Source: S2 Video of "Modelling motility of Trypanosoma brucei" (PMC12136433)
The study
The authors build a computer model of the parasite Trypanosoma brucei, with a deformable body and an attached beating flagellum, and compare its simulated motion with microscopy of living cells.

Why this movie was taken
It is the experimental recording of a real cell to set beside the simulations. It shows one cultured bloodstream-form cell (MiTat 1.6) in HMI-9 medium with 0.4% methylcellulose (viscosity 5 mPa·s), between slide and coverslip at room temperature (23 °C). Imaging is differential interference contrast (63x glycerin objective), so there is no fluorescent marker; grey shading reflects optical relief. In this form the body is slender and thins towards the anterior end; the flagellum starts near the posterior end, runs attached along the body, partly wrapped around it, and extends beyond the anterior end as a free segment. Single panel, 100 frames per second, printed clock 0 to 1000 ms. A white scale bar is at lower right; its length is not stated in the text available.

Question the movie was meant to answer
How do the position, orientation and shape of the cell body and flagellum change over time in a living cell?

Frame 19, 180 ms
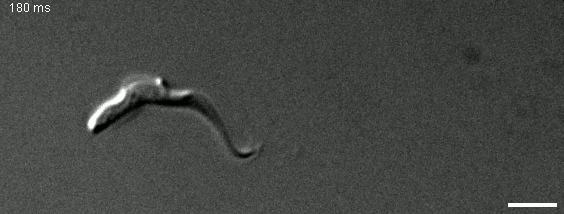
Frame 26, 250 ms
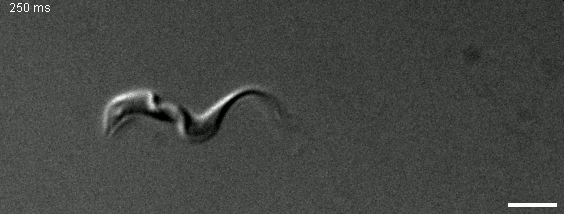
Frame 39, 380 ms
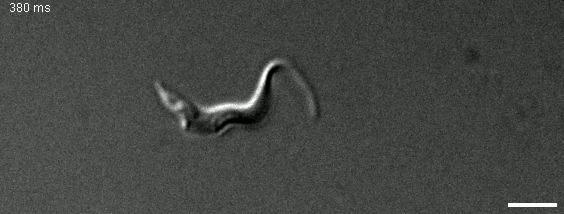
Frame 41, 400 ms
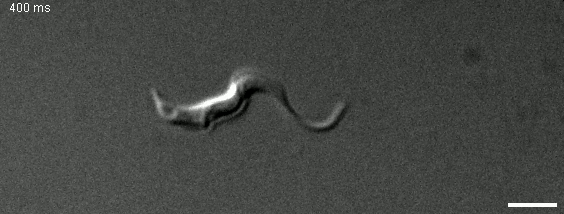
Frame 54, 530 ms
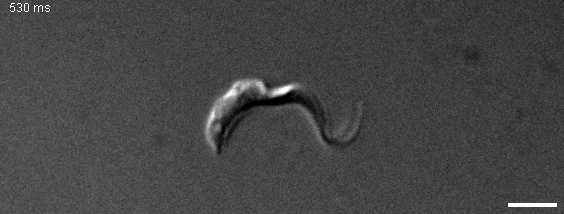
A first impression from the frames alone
A standing bend perpendicular to the beat plane: the cell is an inverted V in one edge-on view and an upright V half a turn later. Seen: the two edge-on views in each turn differ. Near 140, 450 and 830-850 ms the cell peaks at the mid-body and the straight-looking front slopes to one side. Near 300, 600-620 and 990 ms the mid-body is the low point and the straight front slopes to the other side. Successive views are roughly 145-215 ms apart, close to half a roll. Inference: a purely planar beat seen edge-on would lie along the swimming axis. A front that is straight but strongly oblique, and flips sign each half turn, points to a body-fixed bend out of the beat plane that persists for many beats. This explains the 'sideways' anterior postures and the apparent 'stalled' troughs at 600-610 and 980-990 ms better than a wave stopping. The earlier notes raised a standing curve only as an option and did not use the opposite-sign view as a test.

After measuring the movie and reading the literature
Swimming trypanosome keeps a rolling, helical body bend
One filmed sleeping-sickness parasite kept a strongly bent, partly corkscrew average shape that turned with the cell about three times a second, so in all five edge-on views it alternated between a roof and a valley.

This rests on one cell over fewer than three rolls. The tests that would settle it, a second living cell or volumetric imaging, could not be run here.

The first reader saw this trypanosome make an inverted V in one edge-on view and an upright V half a turn later, and proposed a standing bend perpendicular to the beat plane.

The observation holds. I traced the midline in all 101 frames. Averaged over about one beat, the angle between front and back swings roughly 60 degrees either way with a single peak at 2.9 Hz, the roll rate. In five of five edge-on views, found from minima in beat power, the averaged front alternates: -28, +18, -29, +32, -19 degrees. A shape fixed in the rolling cell explains 48% of tangent variance, against 5% for shuffled frames.

The geometry needs correcting. Six of six face-on views are bent too. A planar bend that rolls should leave one slow shape component; this cell has two, in a ratio of 0.76, where synthetic planar cells give at most 0.05 and a synthetic helix 0.70. The mean tangent winds through about 280 degrees even when roll phase comes from beat power alone. The average form is a partial helix: front arm perpendicular to the beat plane, rear arm mostly within it, net bend oblique at 47-54 degrees. One earlier measure, hodograph roundness with self-derived phase, proved unable to exclude a planar bend, so I do not rely on it. The likely cause, the flagellum's half-turn wrap, is inferred. Handedness is unresolved.

Of five simulations opened, reference movie S1 has a nearly planar bend, 80 degrees to its beat plane but only about 15 degrees in size, against 45-49 in the cell; soft-body S5 shows almost none. Three could not be tested.

One claim fails. The bend accounts for oblique posture at 600-610 ms but does not show that the wave kept going: its phase shifts by about half a beat there, and not at the other four edge-on views. A brief pause and a weak-signal sign error both remain possible.

Little is new in kind. The source paper reports a banana shape, helix-like chirality and a helical path, and Fig 3 prints both edge-on postures without comment. Nearest, Wheeler (2017) reconstructed helical beat-averaged shapes in eight procyclic cells; Walker et al. (2019) saw a mid-cell bend perpendicular to the distal beat plane in tumbling cells. Left as new is one bloodstream-form measurement and its mismatch with the model.

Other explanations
1. Planar bend exactly perpendicular to the beat plane (the reader's version): about 7% for this cell. For: the anterior arm is perpendicular; S1 does this. Against: PC2/PC1 0.76 vs at most 0.05; winding near 280, not 180, deg; 6 of 6 face-on views bent.
2. Chance beat phases in edge-on frames: under 3%. Against: survives 50 ms averaging, 5 of 5 alternating signs, power at the roll frequency.
3. DIC shear or segmentation offset: under 2%. Fixed in the camera frame, so it cannot alternate with roll.
4. Rigid precession of a straight cell: under 2%. Front and rear would tilt alike; they are antiphase.
5. A real wave pause, which the reader's claim was meant to replace: not excluded at 600-620 ms, 1 of 5 edge-on views. Wave phase shifts there by about 160-200 deg, equal to a delay of about 20 ms, and runs on through the other four; a sign error where the signal is weakest is also possible. 980-990 ms is at the record's end, untestable. So the bend accounts for oblique posture but does not rule out a pause.

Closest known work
PMC5308837 (Wheeler 2017; opened): nearest. Fits rotation amplitude and phase, beat amplitude and beat-plane orientation along swimming T. brucei, sets the beat to zero and reconstructs a helical beat-averaged shape in 8 cells. Same idea and result, more cells. Differs: procyclic form; in the passages read, no statement that edge-on views alternate or that the anterior arm is perpendicular. Left as new: one bloodstream-form case, its bend orientation, and the mismatch with this paper's simulation.
PMC6737910 (Walker 2019; opened): 3D imaging; tumbling cells have a ~90 deg mid-cell bend with the distal beat plane perpendicular to it, explained by helical attachment. Differs: tumbling, not persistent swimming.
PMC4288712 (Alizadehrad 2015; opened): bloodstream-form model with bowed time-averaged centreline and non-zero mean torsion. Differs: simulation.
PMC3499580 (Heddergott 2012; opened): bloodstream form, 180 deg wrap, 2.8 Hz rotation, helical path, tomography; says the cell itself does not resemble a corkscrew. Differs: no decomposition of mean shape.
PMC4752354 (Bargul 2016; opened): 'cellular waveform' from oscillation, chiral attachment and stiffness. Differs: no beat-averaged shape in passages read.
PMC12136433 (source; opened): banana and chirality, not their orientation in the living cell.

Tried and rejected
- Hodograph aspect with self-derived roll phase as proof of a helix: rejected, since synthetic planar bends reach 0.79 that way; replaced by PC2/PC1 and an independent phase.
- One fixed beat frequency with a planar rolling beat: optimum 27.4 Hz, de-rolled spectrum 25.35 Hz; full fit reaches only 64% of variance and beat phase drifts, so used only for timing.
- First pass on simulations with the main-movie method: failed for S5 (filter passed twice the roll rate); replaced by a harmonic fit for S1 and S5. S7 not recovered (length CV 0.28); S6 and S9 roll less than once.
- Handedness: not claimed, near and far sides cannot be told apart.
- Rolling as passive screwing: advance per roll about 11 um against a rough pitch near 20 um; too uncertain to use.

